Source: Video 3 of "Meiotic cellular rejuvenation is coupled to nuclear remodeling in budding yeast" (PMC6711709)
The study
The authors use time-lapse fluorescence microscopy of budding yeast (Saccharomyces cerevisiae, SK1 background) to follow nuclear components, including ones that change with age, while diploid cells go through the two meiotic divisions and form gametes (spores).

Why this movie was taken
It follows nucleolar material in an aged cell (nine generations old, strain UB16712, no mutation under test). Aged cells were enriched by biotin labelling and magnetic sorting, then put in sporulation medium at 30°C. Nsr1-GFP, an rRNA processing factor, marks nucleoli (green); Htb1-mCherry, histone H2B, marks chromosomes and is used for meiotic staging (shown in magenta, judging from the frames). Single panel; other cells are in the field and no label marks the aged cell. Images are deconvolved wide-field, maximum-intensity z-projections. The methods give one image every 15 min for 15–18 h; no clock is printed. Playback is four time points per second, so file frames repeat. Scale bar 2 µm.

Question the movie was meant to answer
Where is the nucleolar marker relative to the chromosomes over the course of meiosis and gamete formation in an aged cell, and does its distribution or amount change?

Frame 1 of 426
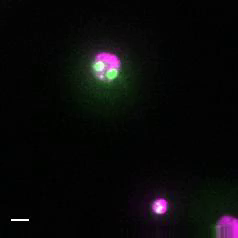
This diploid budding yeast cell has been starved into meiosis, in which one nucleus divides twice inside an intact nuclear envelope and new plasma membranes grow around four products to make spores. Htb1-mCherry reports the chromatin, and Nsr1-GFP reports the nucleolus, where rDNA on chromosome XII is transcribed and ribosomes begin assembly. In young yeast the nucleolus is usually one crescent against the nuclear envelope; in other work, ageing mother cells often develop enlarged or fragmented nucleoli. The experiment asks whether this material travels with the chromosomes into the gametes or parts from them.

The upper cell, probably the aged one, has not begun its divisions: its chromatin lies in a single nucleus about 3 µm across. Its Nsr1 is concentrated in two separate round bodies on one side of the nucleus, with most histone signal massed opposite, so the nucleolus is probably fragmented or enlarged, although a projection could hide a link between the bodies. Weak Nsr1 haze surrounds the nucleus. One frame cannot separate a premeiotic nucleus from prophase I. The smaller neighbour has a compact nucleus under 2 µm wide where Nsr1 overlaps the histone, and a third nucleus is cut off by the field edge.

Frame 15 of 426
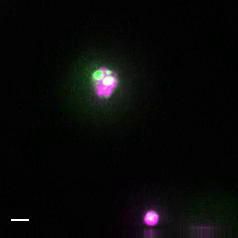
The aged cell is still undivided, and its nucleus is turning or reorganising before meiosis I. Over about two imaging steps, roughly 30 min, its main chromatin mass moves to the opposite side of the nucleus while the Nsr1 bodies keep to the other side. Midway, the two large bodies appear as one elongated body at the nuclear edge, and now they are two again. Overlap in the projection as the nucleus or whole cell rolled explains this more simply than fusion and re-splitting, though 15 min sampling cannot exclude a brief merger. A small third Nsr1 focus beside them, already faintly visible at the start, favours a persistently fragmented nucleolus.

The chromatin now looks lumpier and less smoothly rounded. In other work, prophase I chromosomes compact and cytoskeletal forces acting through the nuclear envelope move them, so this is probably prophase, but viewing angle could contribute. Nsr1 remains associated with the chromatin, with no clear loss. The neighbour's nucleus also remains single and compact.

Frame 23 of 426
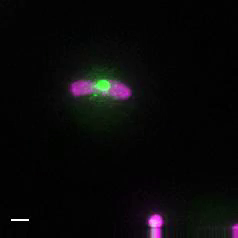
The aged cell has entered anaphase I: its spindle is probably pulling homologous chromosomes apart. Within about one 15 min step, the single chromatin mass has become two elongated Htb1 masses spanning nearly 7 µm, with weak histone signal between them. This supports the earlier prophase reading and places that nucleus late in it or in metaphase I.

The nucleolus is not moving out with the bulk chromatin. Most Nsr1 sits in one round body about 1.5 µm across, in the midzone, with little histone overlap, plus a small focus nearby. Either rDNA on chromosome XII is lagging, since in mitosis it separates last, or nucleolar material has come off the chromosomes; Nsr1 marks protein, not rDNA, so this frame cannot decide.

The two large bodies now appear as one, through fusion, overlap in projection or loss of one; any change in amount is unclear. The neighbour's nucleus remains undivided.

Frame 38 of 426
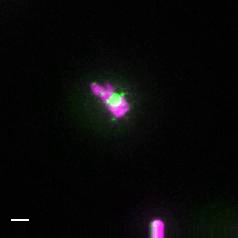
The aged cell is moving from the end of meiosis I toward meiosis II, while most of its nucleolar protein has not visibly divided between the two chromosome sets. About one imaging step after anaphase I, the Htb1 masses were still apart and one had bent. The large Nsr1 body, still about 1.5 µm across, lay between them, with a small Nsr1 focus at the inner edge of each mass. Those foci may be nucleolar protein still on, or reassembling on, segregated rDNA. The large body's persistence makes brief rDNA lagging less likely and favours material left off the chromosomes, without proving it.

One step later, the chromatin is irregular and multi-lobed along a tilted axis. This probably reflects meiosis II spindles forming or pulling, with the cell turned, but four sets cannot be counted. The large body now overlaps chromatin, which projection alone could produce, so reattachment is not established. One tiny focus lies outside the histone signal. Nsr1 shows no clear loss.

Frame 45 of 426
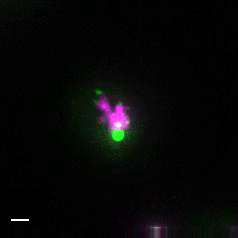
The aged cell is probably in meiosis II, with its spindles pulling sister chromatids apart while the large nucleolar body stays off the chromosomes. Over about one imaging step, the Htb1 chromatin has become branched, with two arms reaching out from a broader mass. That fits two spindles seen at an angle, but four sets still cannot be counted.

The large Nsr1 body, still compact and about 1.4 µm across, now lies beyond one end of the chromatin with almost no histone signal. The overlap one step earlier was therefore probably projection, although real movement cannot be excluded. This strengthens the case for material left off the chromosomes, since lagging rDNA would be expected to have been pulled in by now.

A small bright Nsr1 focus overlaps the chromatin beside the body, and fainter foci sit near the arm tips, so a minor pool probably remains with the segregating chromosomes. Whether nuclear envelope encloses the large body is not shown. Nsr1 shows no clear loss.

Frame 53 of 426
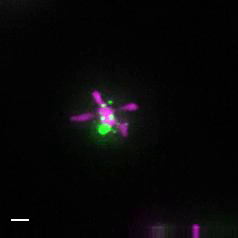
The aged cell is in anaphase II, and its spindles have pulled chromatin out toward four poles while most nucleolar protein stays behind. Within about one 15 min step, four elongated Htb1 lobes, each roughly 1.5–2.5 µm long, have come to radiate around a central histone mass. This confirms meiosis II.

The large Nsr1 body, still about 1.4 µm across, sits beside the central mass, not on any lobe. Several small foci lie on or around that centre, and the lobes carry almost no Nsr1 beyond faint spots near their inner ends. The earlier suggestion that a minor pool travels at the arm tips is therefore weakened.

The bright histone left in the centre is unexpected if four sets are separating cleanly. It may be chromosomes still being pulled out, or DNA that will be left behind, such as the extrachromosomal rDNA circles known to accumulate in old mothers. Later frames should show whether it empties into the lobes. Nsr1 shows no clear loss.

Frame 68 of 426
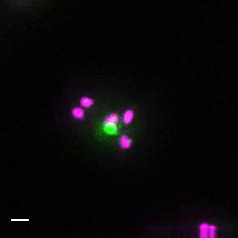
The aged cell has pulled four chromatin masses apart in meiosis II, leaving most of its nucleolar protein and some histone-marked material outside the four gamete nuclei. Over about two imaging steps (roughly 30 min), the four Htb1 lobes draw away from the centre, then shorten and round into separate nuclei about 1.3 µm across, as expected when the spindles disassemble.

The central histone mass shrinks but does not empty into them, so slow segregation alone now looks less likely, although a thin unresolved bridge could escape detection. The mass may hold rDNA circles, a missegregated chromosome or histone no longer on DNA; Htb1 cannot distinguish these.

The large Nsr1 body stays bright, about 1.5 µm wide, against this remnant. Its smaller neighbouring foci are no longer distinct, through merging, dispersal or overlap in projection. Weak Nsr1 spots appeared at the trailing ends of some lobes midway, and one remains faintly on a nucleus, so a small pool probably does travel with the chromosomes after all. Whether a membrane encloses the remnant is not shown; in other work, a nuclear envelope-bound compartment is left outside the gametes at this stage (PMC9754704).

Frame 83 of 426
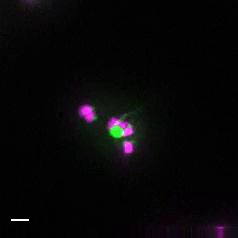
The aged cell is probably packaging its four gamete nuclei while the nucleolar remnant stays outside them as a compact body. Over two imaging steps, about 30 min, the four Htb1 nuclei draw into a tighter cluster: two now nearly overlap, and a third lies against the remnant. This could reflect prospore membranes closing and rounding up around the nuclei, or the cell turning in projection; no membrane is labelled.

Nsr1 in the large body neither divides nor visibly fades, and it stays about 1.4 µm wide. The leftover histone spreads into a lumpy rim along one side of it, still not emptying into the gamete nuclei, although one nucleus is now hard to separate from that rim. Faint Nsr1 patches sit at the edges of several gamete nuclei, supporting a small inherited or newly reassembling nucleolar pool. A weak Nsr1 strand, about 2 µm long, extends from the remnant. It may be nucleolar protein along stretched nuclear envelope, but that is a guess, and it may be only an optical streak from a very bright body.

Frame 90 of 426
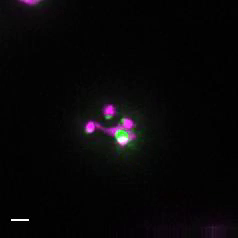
The gamete nuclei are probably establishing small nucleoli of their own, while most of the old nucleolar protein remains in the discarded body. Within about one imaging step, small Nsr1 caps have become distinct on three of the four nuclei, two of them facing the centre of the group; the fourth nucleus is hidden by the large body. This strengthens the case for a small inherited or rebuilt pool; neither rRNA synthesis nor the protein's origin is shown.

The large Nsr1 body keeps its size of about 1.4 µm with no clear loss. Its strong overlap with histone is probably the fourth nucleus lying above or below it, since the whole group has rearranged, perhaps as the cell turned.

The leftover histone is now dimmer than the gamete nuclei and drawn into a tail that tapers to a thin strand reaching one of them. This may be histone spreading within a remnant of nuclear envelope, or a chromatin bridge that has not yet resolved.

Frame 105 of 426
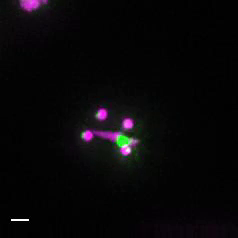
The aged cell now holds four compact gamete nuclei, each about 1.2 µm across, and the old nucleolar body clearly lies outside all of them. Over two imaging steps, about 30 min, the fourth nucleus comes out from behind the large Nsr1 body carrying its own bright Nsr1 focus. This confirms that their earlier overlap was mostly projection. The large body stays about 1.4 µm wide with no clear loss.

The Nsr1 caps on two other nuclei shift to different sides in different directions, so those nuclei are probably turning independently rather than with the whole cell. Nucleolar rearrangement is also possible. The remaining nucleus carries a similar amount of Nsr1, but over its chromatin and less sharply peaked, as a cap would look if seen face-on.

The leftover histone forms a smooth wedge about 3 µm long, with a small Nsr1-containing point on the body's other side. Its shape suggests material filling a remnant of nuclear envelope squeezed between growing spores, though neither membrane is labelled. The tip still touches one nucleus, so a chromatin bridge remains possible.

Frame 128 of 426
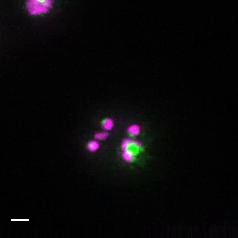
The discarded nuclear compartment is breaking into two pieces outside the gamete nuclei, and the larger piece keeps the old nucleolar body. Over about three imaging steps, roughly 45 min, the histone wedge first thins along its length, then parts. One piece closes up against one side of the Nsr1 body, with the fourth gamete nucleus pressed against the other, while the other piece shortens to about 1.6 µm and lies between two gamete nuclei without detectable Nsr1. Growing spores probably squeeze and pinch a tube of leftover nuclear envelope, though no membrane is labelled. The smaller piece also draws away from the nucleus it had touched, so a persistent chromatin bridge now looks less likely.

The Nsr1 body stays compact and bright amid a weak haze, with no clear loss. The gamete nucleus whose Nsr1 had overlapped its chromatin now shows a faint cap facing the large body, so all four have some nucleolar protein, inherited or newly made. Another nucleus's cap now overlaps its chromatin, consistent with turning. A different cell, coming into view at the field edge, still has an undivided nucleus; the small neighbour seen at the start has left the field.

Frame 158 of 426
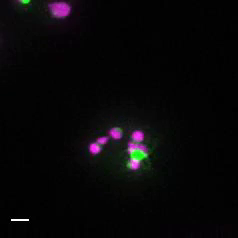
The discarded nuclear material persists for about another hour outside the four gamete nuclei, which keep their number and compactness. The large Nsr1 body becomes wedge-shaped, about 1.8 µm long, with no clear loss. Growing spores probably squeeze it, though no membrane is labelled. Leftover histone lies mainly along one side, opposite the gamete nucleus that flanks the body. In other work, a programmed rupture of the vacuole digests whatever the spores leave in the mother cell (PMC6993124); nothing here shows that yet.

The smaller histone piece shortens to about 1.3 µm without filling in with Nsr1. It again approaches its flanking nuclei in projection, which weakens the case against a bridge. The gamete Nsr1 caps persist and shift sides, as expected if nuclei turn.

At the field edge, another cell has probably entered anaphase I: within one step, a smaller chromatin mass appears about 4 µm from a bright Nsr1 body. Any partner mass is out of view, and cell movement remains possible.

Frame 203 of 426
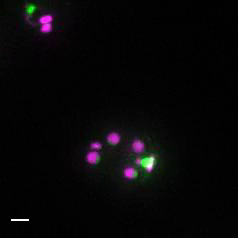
The discarded nuclear compartment separates from the gamete nuclei and keeps most of its contents, so nothing has destroyed it about 90 min on. The four nuclei spread slightly apart, which fits spores growing and filling out. The large Nsr1 body moves outward, and the nucleus beside it becomes clear of it. The body holds its size, about 1.5 µm, until the last step, when it looks slightly smaller, about 1.4 µm; squeezing or turning could explain that as well as loss. Leftover histone shifts from its inner side to its outer edge, where it now overlaps Nsr1, plus a small inner point. Rotation of the compartment explains this more simply than mixing. The smaller histone piece pulls clear of one neighbouring nucleus, making a bridge between the two unlikely. Small Nsr1 caps persist on some gamete nuclei.

The edge cell apparently repeats the sequence. Two chromatin masses flank its Nsr1 body, then two parallel rods extend away from it, then shorten into paired oval nuclei. This is probably anaphase II, about an hour after its anaphase I, with other products out of view. Its Nsr1 body also stays off the visible nuclei, a thin histone strand beside it; its age is unknown.

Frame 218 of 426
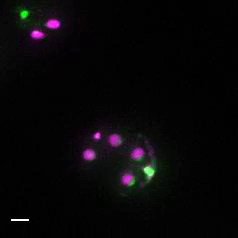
The discarded nuclear compartment is being drawn out along the cell margin and is probably losing its integrity, while the four gamete nuclei stay compact. In the first 15 min step, the Nsr1 body becomes sharply triangular but keeps its histone along the outer edge. In the next, about half of that histone leaves, and a faint, patchy arc of histone with weak Nsr1 appears along the cell margin, over 5 µm long and running past the body on both sides. Leakage from a ruptured envelope remnant into the narrow space outside the spores would explain this, possibly as vacuolar lysis begins. Stretching of an intact remnant is a strong alternative: in another cell of this study, a nuclear pore protein shows the discarded envelope lying as a long beaded arc well before it vanishes.

The Nsr1 body shrinks to about 1.1 µm and its signal falls by roughly a fifth in that last step, so some protein has probably been lost or has spread into the arc, although its core stays bright. The smaller histone piece condenses to about 0.8 µm and now stands clear of both nuclei, further weakening the bridge idea. Gamete Nsr1 caps persist.

In the edge cell, the paired nuclei move about 2 µm apart, and the histone strand beside its discarded Nsr1 body disappears.

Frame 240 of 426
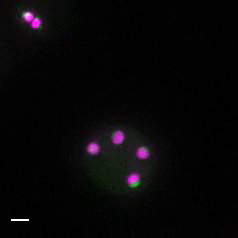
The aged cell has destroyed its discarded nuclear material, while its four gamete nuclei survive. In one 15 min step, the Nsr1 body, the histone arc along the cell margin and the smaller histone piece on the far side all vanish. Their joint loss at separate sites points to a cell-wide event, probably the programmed vacuolar rupture described in other work (PMC6993124), which would release proteases and nucleases outside the spores. The vacuole is not labelled, but bleaching or focus drift would also have dimmed the gamete nuclei, whose Htb1 does not fall. In the same step, a weak haze in both the Nsr1 and the histone channels about doubles in the cell interior, until then its darkest region, and fills the roughly 8 µm cell. That fits the loss of a large vacuole as a separate compartment; the haze could be dispersed fluorescent protein or autofluorescence.

Over the next 30 min, the nuclei stay compact, with small Nsr1 caps that shift around some of them; the brightest is a crescent on one of the two nuclei that flanked the lost body. Spore membranes probably shield them.

In the edge cell, the Nsr1 body outlasts this event, then dims somewhat and overlaps one of the two nuclei as these draw together. Projection could produce that overlap, so uptake is not shown.

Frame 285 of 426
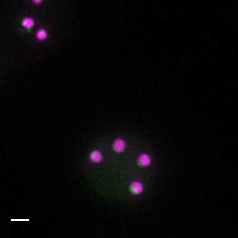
The aged cell now holds four stable gametes, and the nuclear material destroyed earlier does not come back. Over roughly 90 min, the four compact Htb1 nuclei keep their number and arrangement, and no Nsr1 body reforms outside them. This supports permanent loss rather than a passing change of focus.

Small Nsr1 caps remain on the gamete nuclei without clear growth. The brightest swings from the outer side of its nucleus round to the side facing the cell interior, while its neighbour's cap makes a similar but separate shift late on. The nuclei are therefore probably turning within their spores. The haze persists in both channels, mostly in the part of the cell free of nuclei. It could be fluorescent protein, since GFP released in the yeast vacuole survives long enough to serve as a standard assay (PMC9385206), or autofluorescence.

In the edge cell, the discarded Nsr1 body, still lying over one nucleus, fades over the first 45 min or so instead of vanishing in one step. As the two nuclei move from about 1.2 to 2 µm apart, no large body is exposed, only small caps and a weak Nsr1 spot beside one nucleus, so most of the body has gone but a remnant may persist. A third nucleus appears at the field edge, partly through drift, supporting the anaphase II reading.

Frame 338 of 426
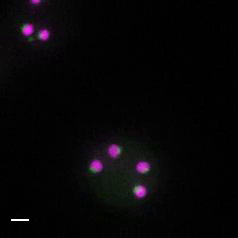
The four gametes are now in a quiet post-division state: over about 105 min, no nucleus is lost and no Nsr1 body reforms outside them. Each gamete nucleus carries a small Nsr1 cap for at least part of the interval, including the one whose signal was hardest to see, which strengthens the view that all four have a nucleolus. None clearly enlarges, so there is no sign that they rebuild the amount discarded.

One cap travels progressively round its nucleus, from the outer side through the side facing its neighbours to the side facing the empty part of the cell. The other caps shift without matching it, supporting independent turning within separate spores. The haze persists in both the Nsr1 and histone channels, so it is either a mixture of leftover fluorescent proteins or autofluorescence.

In the edge cell, the weak Nsr1 spot, about 0.6 µm wide, stays just off the two nuclei without detectable histone. It could be a remnant of the discarded body, or nucleolar material belonging to a nucleus.

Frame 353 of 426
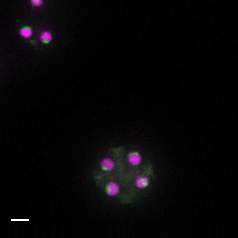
The aged cell is probably collapsing around its four spores to form a compact ascus. In the first 15 min step, only the nuclei's Nsr1 caps turn. In the next, the cell narrows from about 7.4 to 6.8 µm, and the nuclei go from an open arc beside a large empty region to a square, about 3 µm apart. The haze leaves that empty region and becomes over half as bright again, in both the Nsr1 and histone channels, in patches between and outside the nuclei, while rounded areas around each nucleus stay dark, probably the spores excluding it. Loss of fluid and volume, some hours after the discarded material was destroyed, would press and concentrate the mother cell's residue into these gaps. Rolling of the cell may contribute, but alone would not readily explain the brighter haze.

Each gamete keeps a small Nsr1 cap, so collapse spares their nucleoli.

In the edge cell, both nuclei carry their own caps, and the separate Nsr1 spot persists, faintly, without histone. This favours a discarded remnant over either nucleus's nucleolus.

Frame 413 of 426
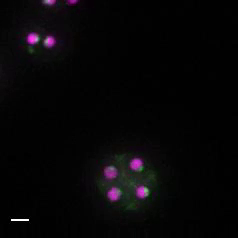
The collapsed ascus has reached a nearly stable state, with four gametes that each keep a compact nucleus and a small nucleolus. Over roughly two hours the cell stays about 6.7 µm wide, so most of the narrowing happened in one rapid event. Most neighbouring nuclei stay about 3 µm apart, but one pair draws closer in the second hour, from about 2.8 to 2.4 µm, so its spores may still be settling or tilting. The haze remains in the gaps between and outside the nuclei, as expected if it is residue packed around walled spores. No Nsr1 body reforms there.

The nucleolar caps neither clearly grow nor disappear. They swing back and forth around their nuclei at different times, so the nuclei probably keep turning independently within their spores.

In the edge cell, drift brings a fourth nucleus into partial view, supporting the reading that it too completed meiosis II. Its Nsr1 spot without histone persists beside one nucleus while both fully visible nuclei carry caps of their own. This further supports a discarded remnant that was not fully destroyed, though its brightness fluctuates.

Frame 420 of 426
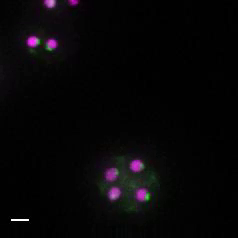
The ascus stays in its quiet end state, and the orientation of the gamete nucleoli is what changes most. Within about one imaging step, the four nuclei nearly keep their spacing while their Nsr1 caps turn by different amounts and in different directions. One moves to overlap its own chromatin, whereas the brightest cap now projects clear of its nucleus at the cell's outer side. That cap looks stronger because it is seen in profile; its total signal is unchanged, so this is not nucleolar growth. Opposed turns again fit nuclei rotating separately within spores, not the whole ascus rolling.

No Nsr1 body returns between the spores, where the weak haze persists.

In the edge cell, one cap swings partway round its nucleus, while the histone-free Nsr1 spot becomes fainter and more diffuse. It may be a remnant still breaking down, but its brightness has fluctuated before, so one step cannot show loss.

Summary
Times assume 15 min imaging steps. Budding yeast meiosis divides one nucleus twice, then builds spores around four products, so whatever stays outside them is lost. The aged cell began with Nsr1 in at least two nucleolar bodies against one chromatin mass. At anaphase I (about 0.75 h), most Nsr1 stayed between the separating chromosomes. At anaphase II (about 1.75 h), four chromatin lobes moved outward, leaving a large Nsr1 body and some histone behind. By about 2.25 h the lobes had rounded into gamete nuclei, which then showed small Nsr1 caps.

The leftover compartment, probably enclosed by old nuclear envelope as found in other work (PMC9754704), split by about 4.25 h. After histone spread along the cell margin at about 7.25 h, all discarded material vanished together at about 7.5 h, probably through programmed vacuolar rupture (PMC6993124). In the same step a weak haze filled the cell interior in both channels. The nuclei survived, probably shielded by spore membranes. At about 11.75 h the cell contracted around them, and the ascus then stayed nearly stable to the end (about 14 h).

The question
The movie answers clearly for location and discarded-body fate, and partly for amount. Nsr1 begins beside the chromosomes (frame 1). Most parts from them during meiosis I (frame 23), stays off the lobes in meiosis II (frames 45–53), and lies outside the gamete nuclei (frames 68–218). The discarded body keeps its size (about 1.5 µm) and signal until about frame 195. It then loses about half its projected area and a third of its signal over three steps (frames 203–218) and is gone at the next (frame 225). All four gametes carry small Nsr1 caps that show no upward trend (frames 240–420), and Htb1 in their nuclei does not drop when the discarded material vanishes, which argues against bleaching or focus loss.

The body's centre is at the display maximum, so a modest early loss there could be missed. Inherited protein cannot be told from newly made protein. No envelope, spore membrane or vacuole is labelled, so the mechanism is inferred. One aged cell cannot show what ageing contributes.

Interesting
1. Histone-marked material stays outside the gamete nuclei (frames 53–218), and one piece lacks detectable Nsr1 (frame 128). It could be extrachromosomal rDNA circles, missegregated chromosome or free histone. In another aged cell of this study, the discarded tagged rDNA also carries histone signal, which makes rDNA circles plausible. I am confident it is excluded but unsure what it is. Labelled rDNA circles, a DNA dye and chromosome tags, compared with *fob1* mutants and young cells, would test this.

2. About half the histone leaves the Nsr1 body and spreads along the cell margin one step before the discarded material vanishes, while the Nsr1 body stays compact (frame 218). In the tagged rDNA cell, histone also fades from the discarded body before the rDNA signal does. The envelope remnant may rupture first, releasing histone faster than condensed nucleolar material. I am fairly sure of the order, less of rupture, because discarded envelope can lie as a long arc well before its loss. Imaging every minute with envelope and vacuole markers, with and without vacuolar proteases, would test it.

3. The ascus contracts within one step, about 4 h after the loss (frame 353), suggesting that digestion and collapse are separate events. Two other cells of this study also rearrange into a tighter group after their loss, by about 6 and 23 imaging steps, so the delay seems real but variable. Rolling may exaggerate the narrowing. Three-dimensional volume imaging with plasma membrane and spore wall markers would test this.

